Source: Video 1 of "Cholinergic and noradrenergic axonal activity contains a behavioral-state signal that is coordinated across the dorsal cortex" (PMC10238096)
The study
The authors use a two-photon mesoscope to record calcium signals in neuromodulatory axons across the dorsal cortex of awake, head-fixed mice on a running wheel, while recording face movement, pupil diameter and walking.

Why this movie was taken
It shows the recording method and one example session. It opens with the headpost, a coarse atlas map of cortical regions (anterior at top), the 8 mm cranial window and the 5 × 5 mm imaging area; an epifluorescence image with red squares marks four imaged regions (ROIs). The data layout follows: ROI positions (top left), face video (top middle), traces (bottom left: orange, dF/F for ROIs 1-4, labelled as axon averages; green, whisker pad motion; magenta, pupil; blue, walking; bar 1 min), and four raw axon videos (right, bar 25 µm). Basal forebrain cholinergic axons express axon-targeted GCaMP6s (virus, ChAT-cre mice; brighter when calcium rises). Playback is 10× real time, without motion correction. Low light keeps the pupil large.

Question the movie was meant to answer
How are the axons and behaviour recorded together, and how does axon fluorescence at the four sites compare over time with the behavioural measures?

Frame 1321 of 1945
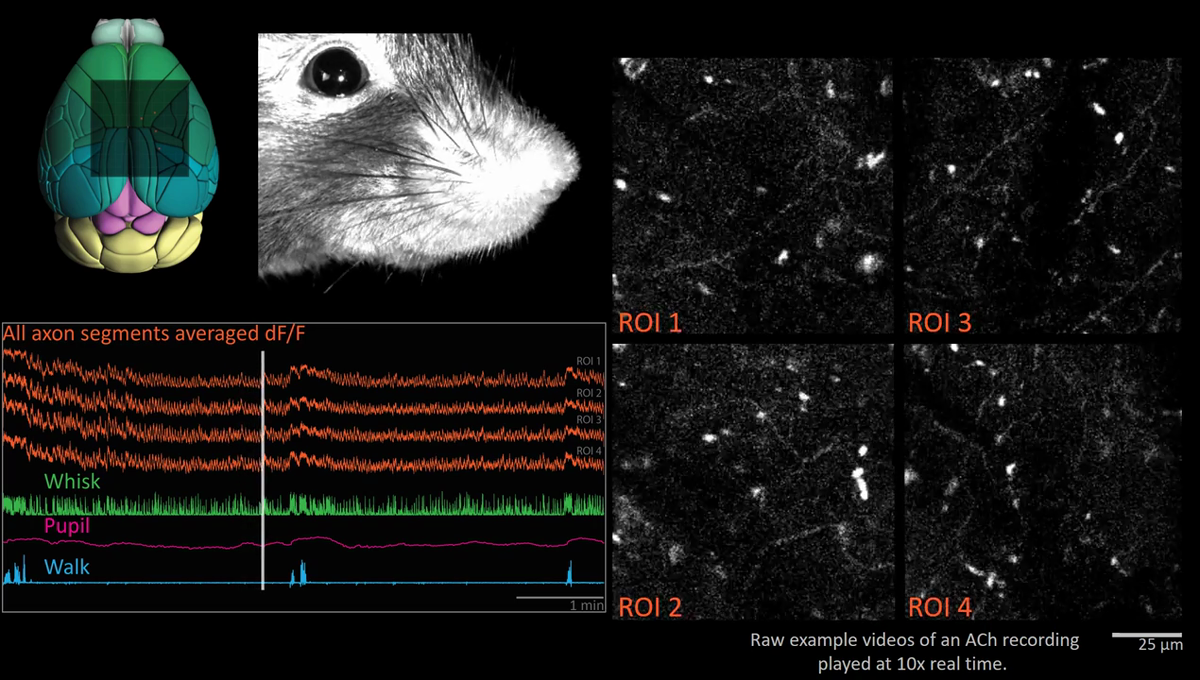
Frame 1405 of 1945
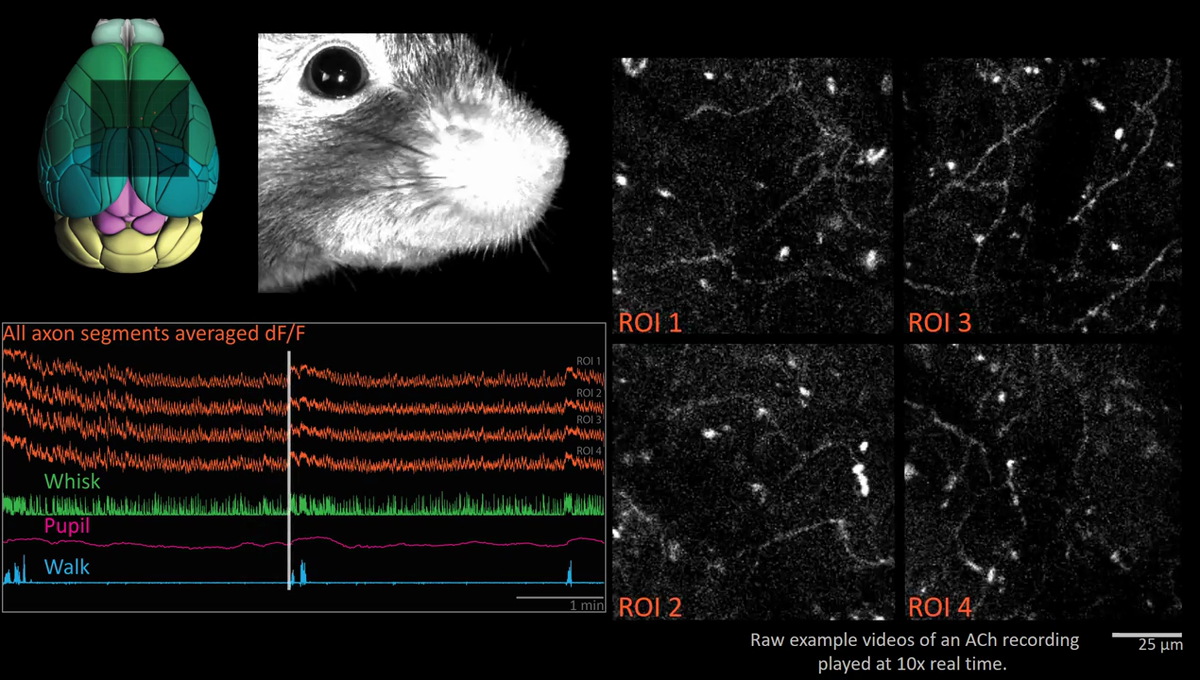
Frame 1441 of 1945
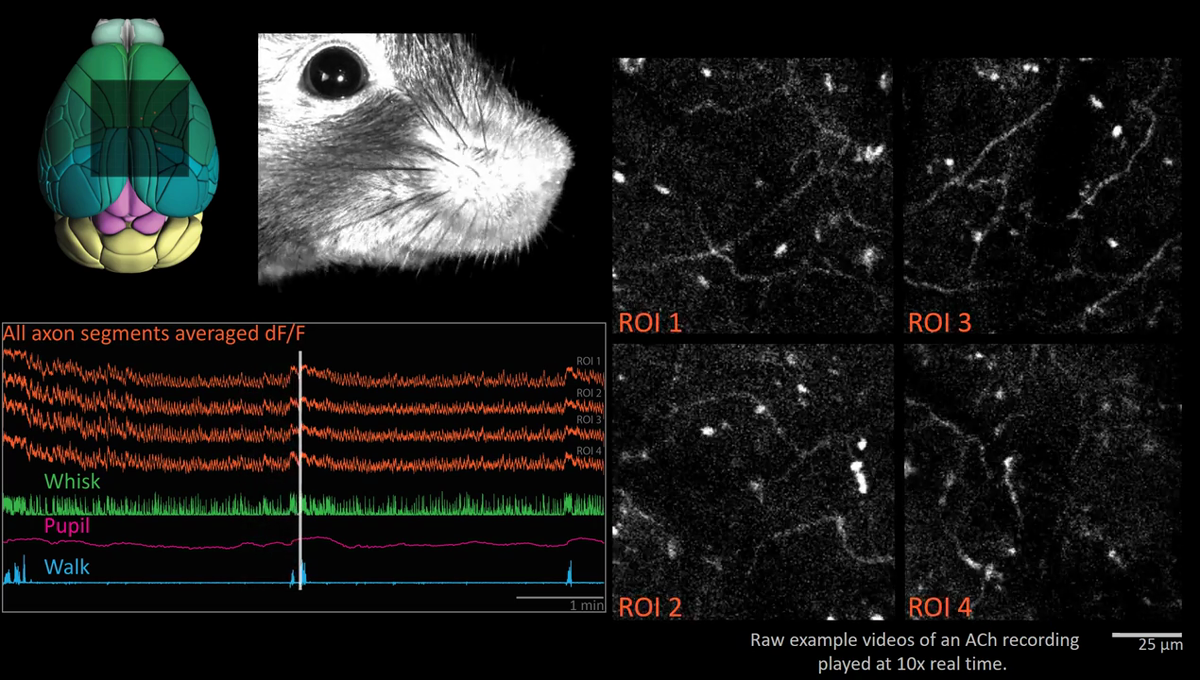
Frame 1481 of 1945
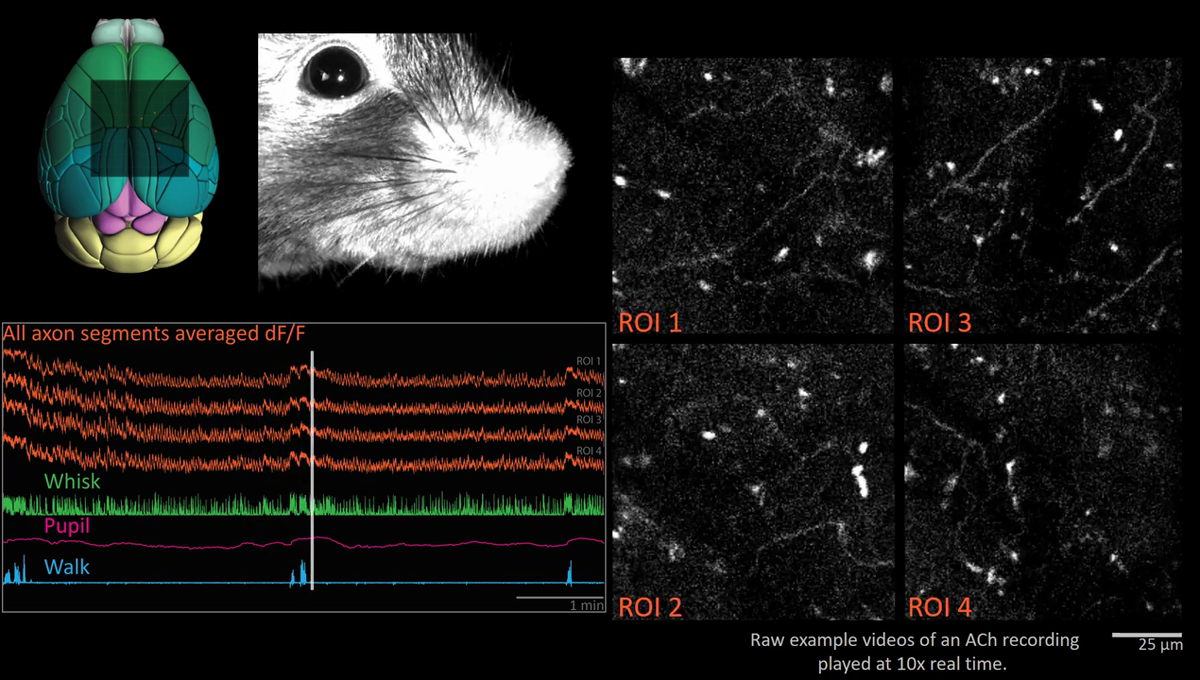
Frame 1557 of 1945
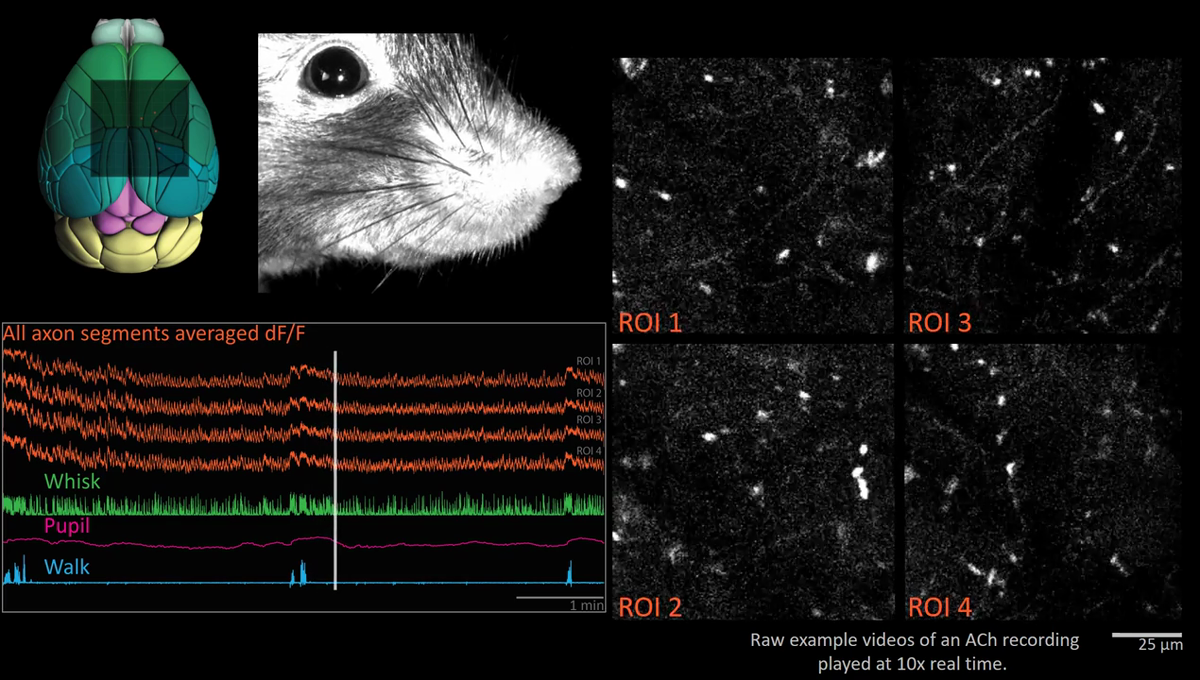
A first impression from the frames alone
Shared axon flicker while the face still looks settled, about 2 s before facial movement and walking begin. The frames show thin branches appearing at all four sites near frame 1395 while the nose and whiskers hold their resting posture. The flicker fades within about a second. The lasting rise starts about a second later, in the same sample as the nose retraction. Cholinergic activity is known from other work to rise before locomotion. My inference is that this is either an internal arousal or preparatory event that preceded visible behaviour, or one of many unrelated flickers. Most other responses here fall in the same second as facial movement, so one with a quiet face tests whether axons only follow movement. It is a single event, and small whisker movements could be missed.

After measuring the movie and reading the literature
Axon flicker before walking is probably ordinary
Acetylcholine axons at all four sites did brighten briefly shortly before the mouse walked, but similar flickers occurred throughout rest, this one coincided with a very small whisker movement, and one event cannot show that it prepared the walk.

Basal forebrain cholinergic axons in this resting mouse flicker throughout the session. The question was whether one flicker, near frame 1393, rose while the face was still and so announced the coming walk. The deciding test, full-rate face video over many walks, could not be run: this is one event, with every fourth frame stored.

The flicker is real in four of four fields. Thin axons brightened 1.6-1.9-fold and faded by the next stored sample, while compact spots stayed within 2%. The lasting rise began at 1401, in the same sample as the large face movement. The interval is 1.7-2.7 s, because the movie's time bar and Fig. 1D disagree.

The face was quiet but not motionless. Whole-face change was low, yet the upper whiskers stepped 0.3 px at both pre-walk flickers while the eye region barely moved. Across low-motion resting samples, axon change and whisker step are correlated (rho -0.44, n=117; -0.41 without the event), more strongly than in any of 252 circular shifts.

That coupling is incomplete. Only 3 of 11 quiet-sample axon rises had a clear upper-whisker step, and axons fell in 4 of the 8 quiet samples with a 0.3 px step. The eye control also correlated weakly. None of 36 other flickers this prominent had a face so quiet before, during and after, which favours the first reader's impression that this one was unusual.

It does not follow that it prepared the walk. A random resting moment has a 32-47% chance of a similar peak in the preceding two or three samples, and peaks preceded only 35% of 17 resting face movements. The plotted trace before a later walk shows no separate flicker.

The source paper covers the general case. Fig. 1D, which I infer shows this session, has axon bumps with small whisker bumps before the first walk. Fig. 2C shows axon activity rising before walking, with flat blebs. The authors attribute the rise to whisker movement starting 0.5-5 s earlier, and to arousal. Behaviour explains only a third of ACh variance. Reimer 2016 also reports a pre-walk rise and warns of unseen small movements. Fig. 2 supplements 1 and 2 were read only as legends.

Most likely this was an ordinary resting fluctuation with a whisker movement too small to see in still frames. What caused it, and whether axons or whiskers moved first, is untested.

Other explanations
Ordinary fluctuation with no relevant facial movement, unrelated to walking: about 28%. For: 8 of 11 quiet-sample rises lack the upper-whisker step. Against: 2 of 2 pre-walk flickers have it; twitches between samples or body movement off camera cannot be excluded.

Preparatory or internal arousal event linked to walking: about 10%. For: it is the last flicker before onset; 0 of 36 others this prominent had so quiet a face; average axon activity rises before walking in the paper. Against: flickers are as common elsewhere (32-47% chance); peaks preceded 35% of 17 resting face onsets, no excess over 47%; the third walk shows no separate plotted flicker just before onset (1 of 1 other onset checked, a check, coarse trace); the authors attribute the average rise to earlier whisking and arousal.

Motion, focus or display artefact: about 2%. Spots flat and ROI shift small.

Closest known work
PMC10238096 (source, opened) is nearest: axons respond to twitches, and average axon activity rises before walking, attributed to earlier whisking and arousal. Left over: a single quiet-face flicker and whisker steps of 0.3 px, which the paper does not single out.
PMC5105162 (Reimer 2016, passages opened): ACh and NE axon activity rises with pupil before walking and fluctuates during stillness; it warns that small whisker or postural movements may have occurred. Differs: V1/A1, no facial micro-movement test.
PMC11281783 (passages opened): cholinergic axons in V1 follow locomotion onset by 477 ms on average. Differs: no pre-onset lead.
PMC13326863 (passages opened): whisker twitches coincide with subtle whole-body twitches and precede pupil dilation. Differs: auditory cortex neurons, not cholinergic axons.

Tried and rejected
1. ROI motion or focus: rejected by spots and registration.
2. First cursor fits failed because labels contaminated them; replaced by a per-frame column search.
3. Whole-face difference as the only movement detector: too coarse, since it misses the 0.3 px whisker step.
4. Deviation from local median posture: no relation in the 37 quietest samples (rho -0.14).
5. The signed-step test was chosen after seeing the event. I therefore repeated it without the event, in halves and with circular shifts. At plus or minus one sample the correlation reverses (+0.3), as differenced alternating signals would give.
6. Peaks before resting face onsets: no excess over chance.
7. The third walk bout lies after the video frames end; its plotted trace shows no separate flicker in the 3-4 px before onset.

